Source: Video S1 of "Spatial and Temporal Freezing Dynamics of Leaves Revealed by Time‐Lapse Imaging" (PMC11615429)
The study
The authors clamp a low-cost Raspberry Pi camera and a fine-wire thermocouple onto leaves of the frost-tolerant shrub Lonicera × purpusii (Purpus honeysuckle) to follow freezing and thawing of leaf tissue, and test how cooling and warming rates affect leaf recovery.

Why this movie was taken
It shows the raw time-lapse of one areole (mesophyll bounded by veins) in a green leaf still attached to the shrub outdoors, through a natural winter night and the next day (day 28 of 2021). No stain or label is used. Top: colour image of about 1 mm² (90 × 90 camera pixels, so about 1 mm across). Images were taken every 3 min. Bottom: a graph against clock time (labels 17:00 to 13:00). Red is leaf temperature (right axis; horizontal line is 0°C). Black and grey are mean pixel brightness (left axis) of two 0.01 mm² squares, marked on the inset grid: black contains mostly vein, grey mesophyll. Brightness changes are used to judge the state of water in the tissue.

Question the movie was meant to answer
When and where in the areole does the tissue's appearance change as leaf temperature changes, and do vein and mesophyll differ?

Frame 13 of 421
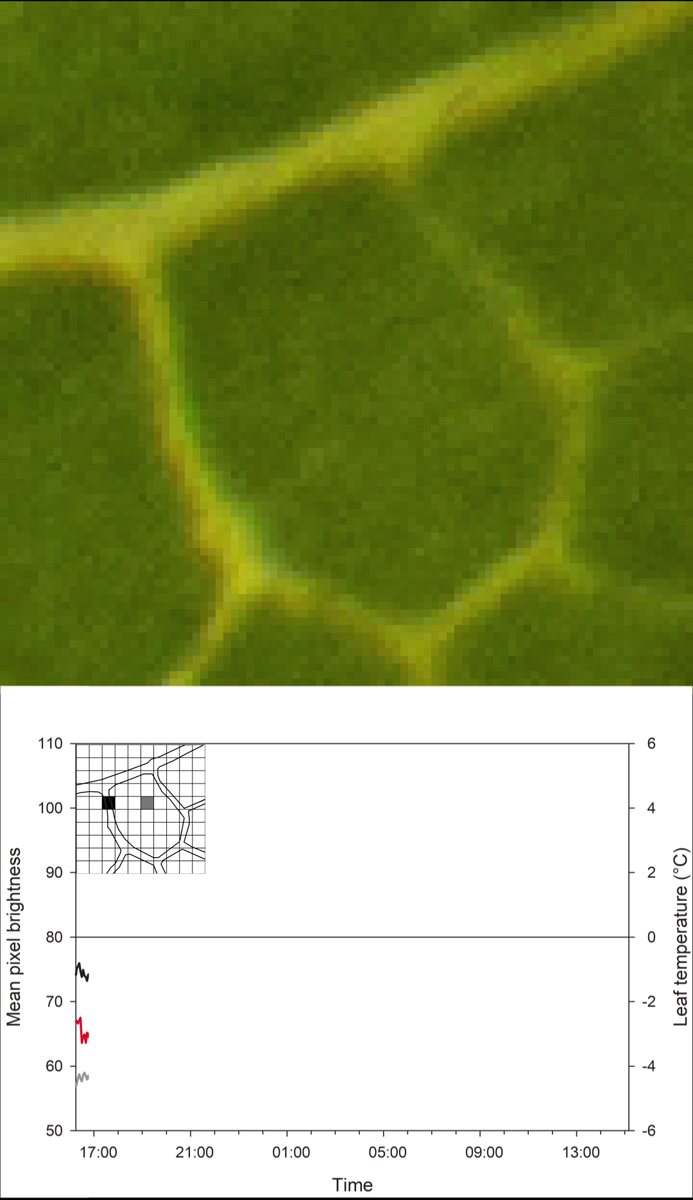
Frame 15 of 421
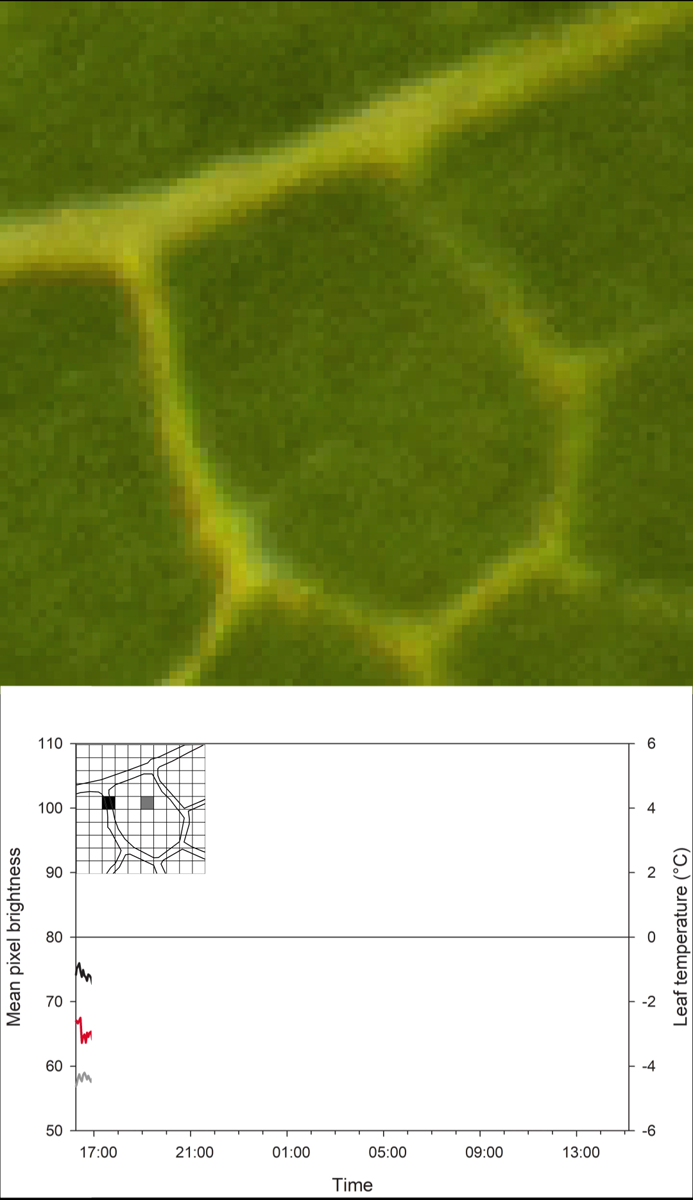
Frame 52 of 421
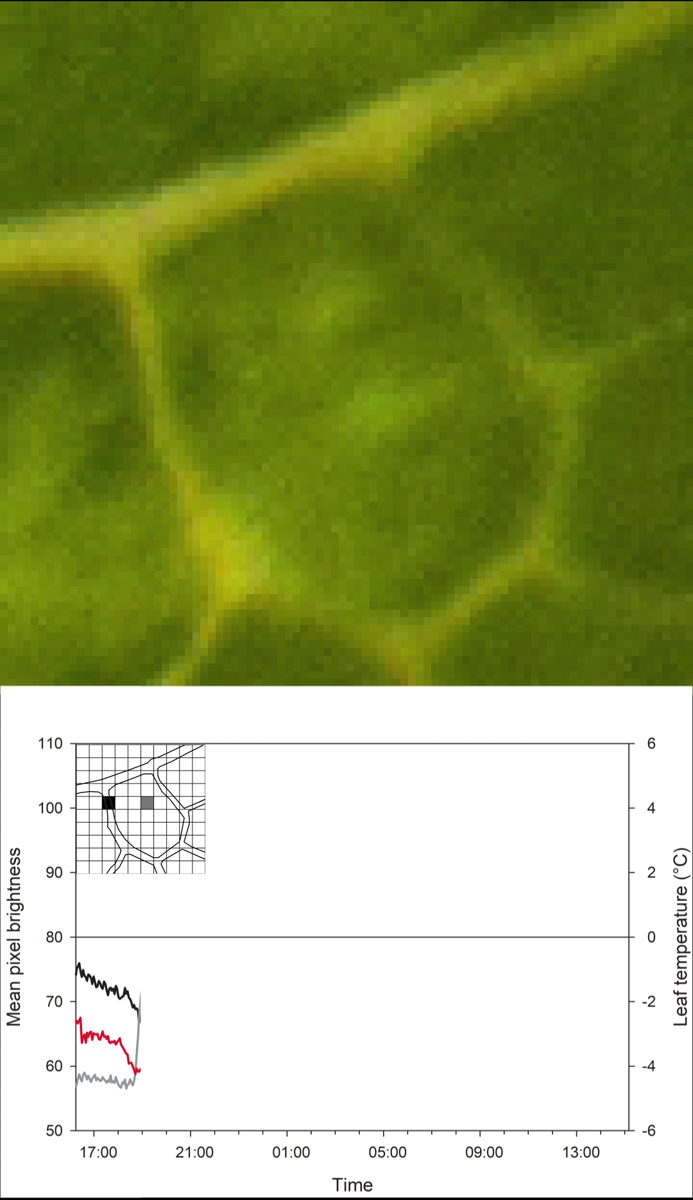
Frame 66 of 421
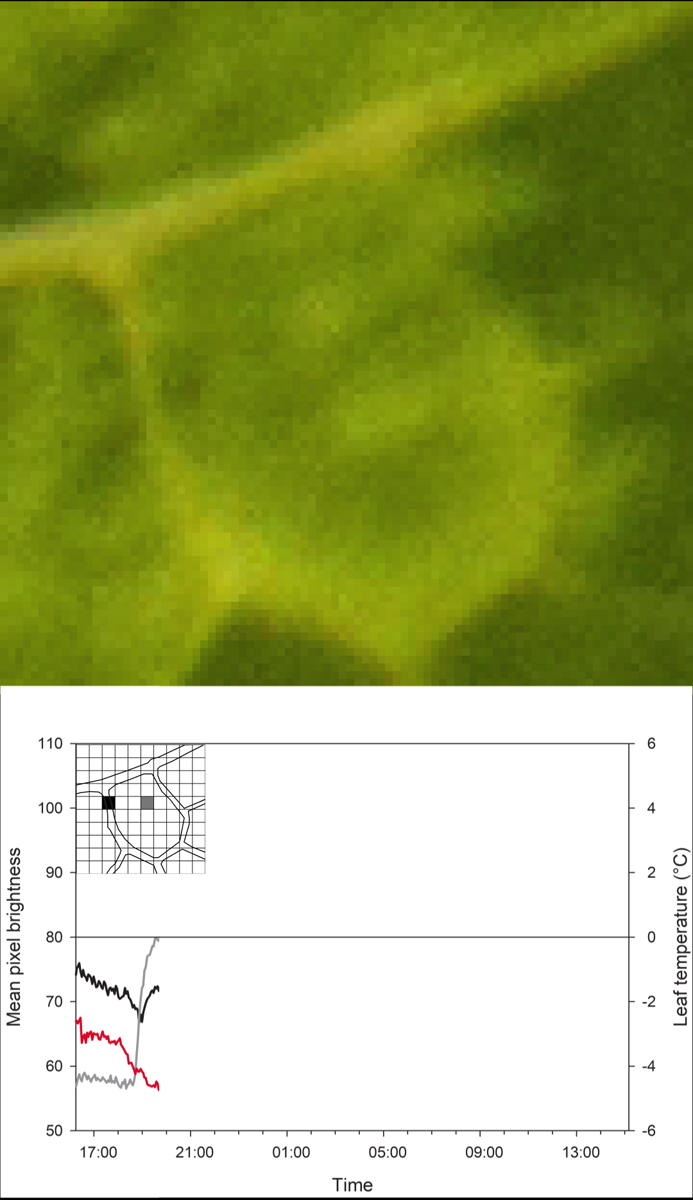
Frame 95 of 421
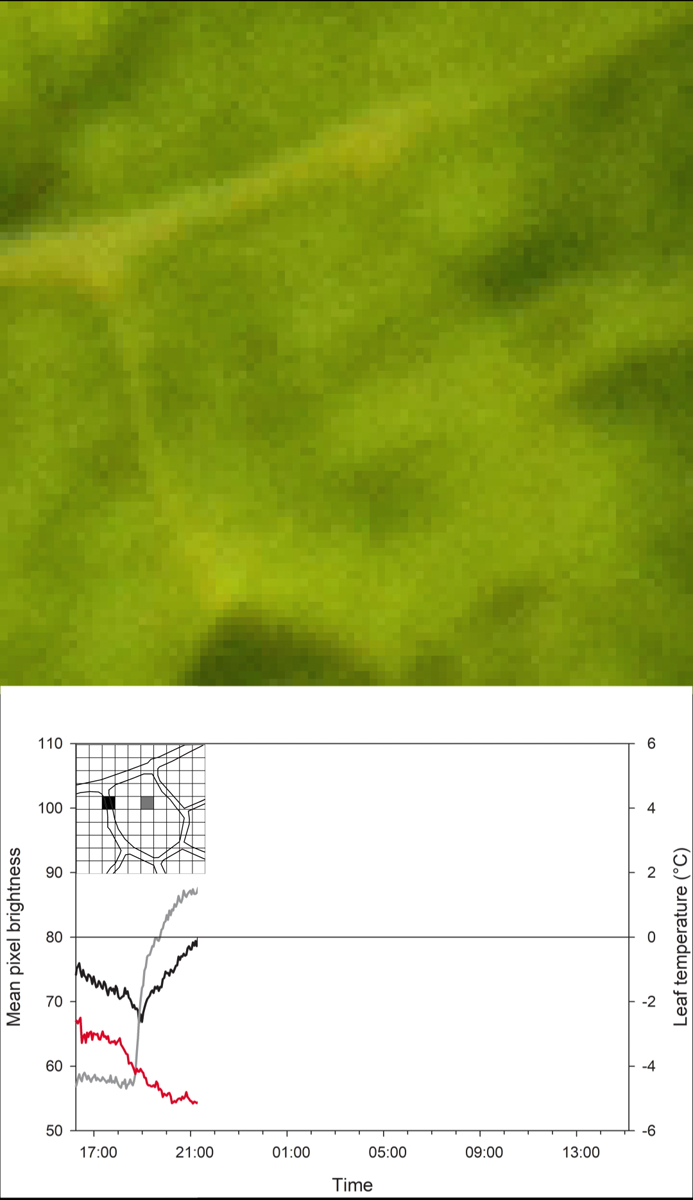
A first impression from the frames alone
Three areoles brighten from separate interior patches within minutes of each other, with no visible connection between them. The patches appear near −4°C at about 18:30–19:00, after roughly two hours of no change near −3°C. Tissue beside the veins stays dark at first. Independent nucleation in three compartments within minutes would be a notable coincidence at constant mild supercooling. One explanation is a hidden common source: ice already in the xylem or in the deeper spongy air spaces, surfacing into each areole (perhaps at blind veinlet ends or substomatal spaces). The camera sees only one leaf face, so the visible start may lag the real arrival of ice. In the sampled areole the patch starts near the end of a fine strand, which suits release from a veinlet, but this is a guess.

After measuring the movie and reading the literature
Leaf patches begin freezing separately, then merge
In one honeysuckle leaf on one winter night, three of the five vein-bounded compartments in view turned bright (froze) within about 25 minutes as the leaf cooled from −3.75 to −4.1 °C, but only one of them is seen to start clearly inside its own compartment, and the movie cannot show what seeded any of them.

The missing tests come first. This is one leaf, one night and one face, with a frame about every three minutes. No second movie, thermal image, exotherm for this leaf or section exists here, so what seeded the ice is untested.

When a hardy leaf freezes, does ice start once and spread, or in several places? The first reader saw three vein-bounded compartments (areoles) brighten within minutes, unconnected, and suspected a hidden common source.

The bright patches are real: they exceed noise and survive drift correction. Left appears at frame 43, centre at 45, upper at 50–51. But only the centre, 1 of 5 compartments in view, clearly starts in its interior. Left and upper touch the picture edge from the outset. The right compartment is mixed, and much of the bottom brightens only at frames 100–135. Left and centre join at a vein junction from frame 50 at low threshold.

The supposed coincidence also weakens. The leaf was not at constant temperature: after a long stay near −3.0 to −3.3 °C it fell to −4.1 °C over frames 38–48, and the three starts sit on or just after that fall. Fig 2A shows over a third of the wider field freezing in the same half hour. Against a purely thermal trigger, the bottom compartment froze after the temperature minimum, with no further cooling, so vein barriers or chance must also matter.

The veinlet guess is partly borne out. A fine strand does end blind inside the central areole, and the main first patch lies 35–70 µm from its tip, as close as 1–4% of the areole. Against it, a second start in the same frame is about 150 µm away, the strand gives no earlier signal, and distance to the areole centre predicts onset equally well (rho 0.85 against 0.84). Of three starts seen inside the frame, one is by a blind tip. The left patch may be another, by hand alignment to Fig 1A.

The source paper plots the two early zones (Fig 1E) and reports mesophyll before veins, but does not discuss separate starts. Vein-bounded units are known to freeze singly in dwarf bamboo, and wheat freezes xylem first and mesophyll later near −4 to −5 °C. What remains new is small: the order and merging of starts in one broad leaf, plus one veinlet-tip coincidence.

I commit to mesophyll freezing from several places during cooling, with veins slowing spread, as the description (about 75%). Seeding is open: xylem or veinlet leak 40%, independent nucleation 35%, spread in an unseen layer 25%. The authors' full image stack could settle whether first-bright sites favour veinlet tips over areole centres.

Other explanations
(a) Independent nucleation in each supercooled compartment, loosely timed by falling temperature (about 35%). For: starts coincide with the cooling step; Fig 2A shows the wider field going from 0 to over a third frozen between about 18:25 and 19:00, so three neighbours in 25 min is unsurprising; dwarf bamboo does this. Against: needs several nucleators per mm² near −4 °C; bottom compartment froze with no further cooling. 
(b) Ice spreading unseen in a deeper layer and surfacing in places (about 25%). For: one face imaged; ice collects in spongy air spaces or between mesophyll layers in other species; left and centre are about 0.5 mm apart yet 2 frames apart, quicker than the visible front. That last point is weak, since the left patch may have started earlier off-screen. Against: patch edges follow veins. 
(c) Areole-middle effect: the veinlet tip is near the middle, so nearness to the tip may mean only distance from major veins (seed at the 94th percentile). Not separable with one areole. 
(d) Artefact: drift makes dark/bright pairs beside veins, not the patches. Surface frost is not excluded by any test I could run; the paper's ex situ match of brightness and exotherms argues against it.

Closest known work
Nearest: PMC4292310 (opened passages; dwarf bamboo): vein-bounded tissue units freeze separately and at random, passing more easily across thinner veins. Same: compartment-wise freezing limited by veins. Differs: lethal deep supercooling, near −20 °C, flash freezing, sclerenchyma barriers. It also cites scattered patch freezing in Cinnamomum. 
PMC5856896 (opened passages; wheat): xylem first, then mesophyll at about −4 to −5 °C, citing the same for Cinnamomum. Differs: infrared, grass leaf, no areoles. 
PMC6914373 (opened passages; potato): wave through veins in 60 s, later diffuse lethal event. 
PMC7582304 (opened passages; Ranunculus): brindled mesophyll freezing, leaves independent. 
PMC7240938 (opened passages; Buxus): where ice sits. 
PMC8137482 (opened passages; wheat leaves): organ scale. 
PMC13242972 (opened; keywords gave no match). 
PMC11615429 (opened, source): same data. 
Kaku 1971 and Hacker & Neuner 2007/2008 not opened, known only through citations. 
Left as new: start order and merging at 11 µm per pixel in one tolerant broad leaf under natural frost, and a single veinlet-tip coincidence. Small.

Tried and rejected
Repeated or spliced frames: differences steady near 3 levels, none identical in frames 36–75. Drift: under 1 px to f54; the search limit of ±1 px was reached after f55, so later vein values are not used. Early vein darkening: mostly drift; the left vein falls from about −4 to −7 before correction to about −1 to −2 after it in f43–47, near noise, so no xylem signal is claimed. Early strand signal: none in frames 38–44 by a measure that finds the seed at +7. My first wording, that compartments in general start separately, was withdrawn: only 1 of 5 shows it cleanly. Treating the lower-right lobe as a separate start was also withdrawn: at detection it touched the main area or a vein. Fig 1B could not be digitised here, so it was judged by eye.

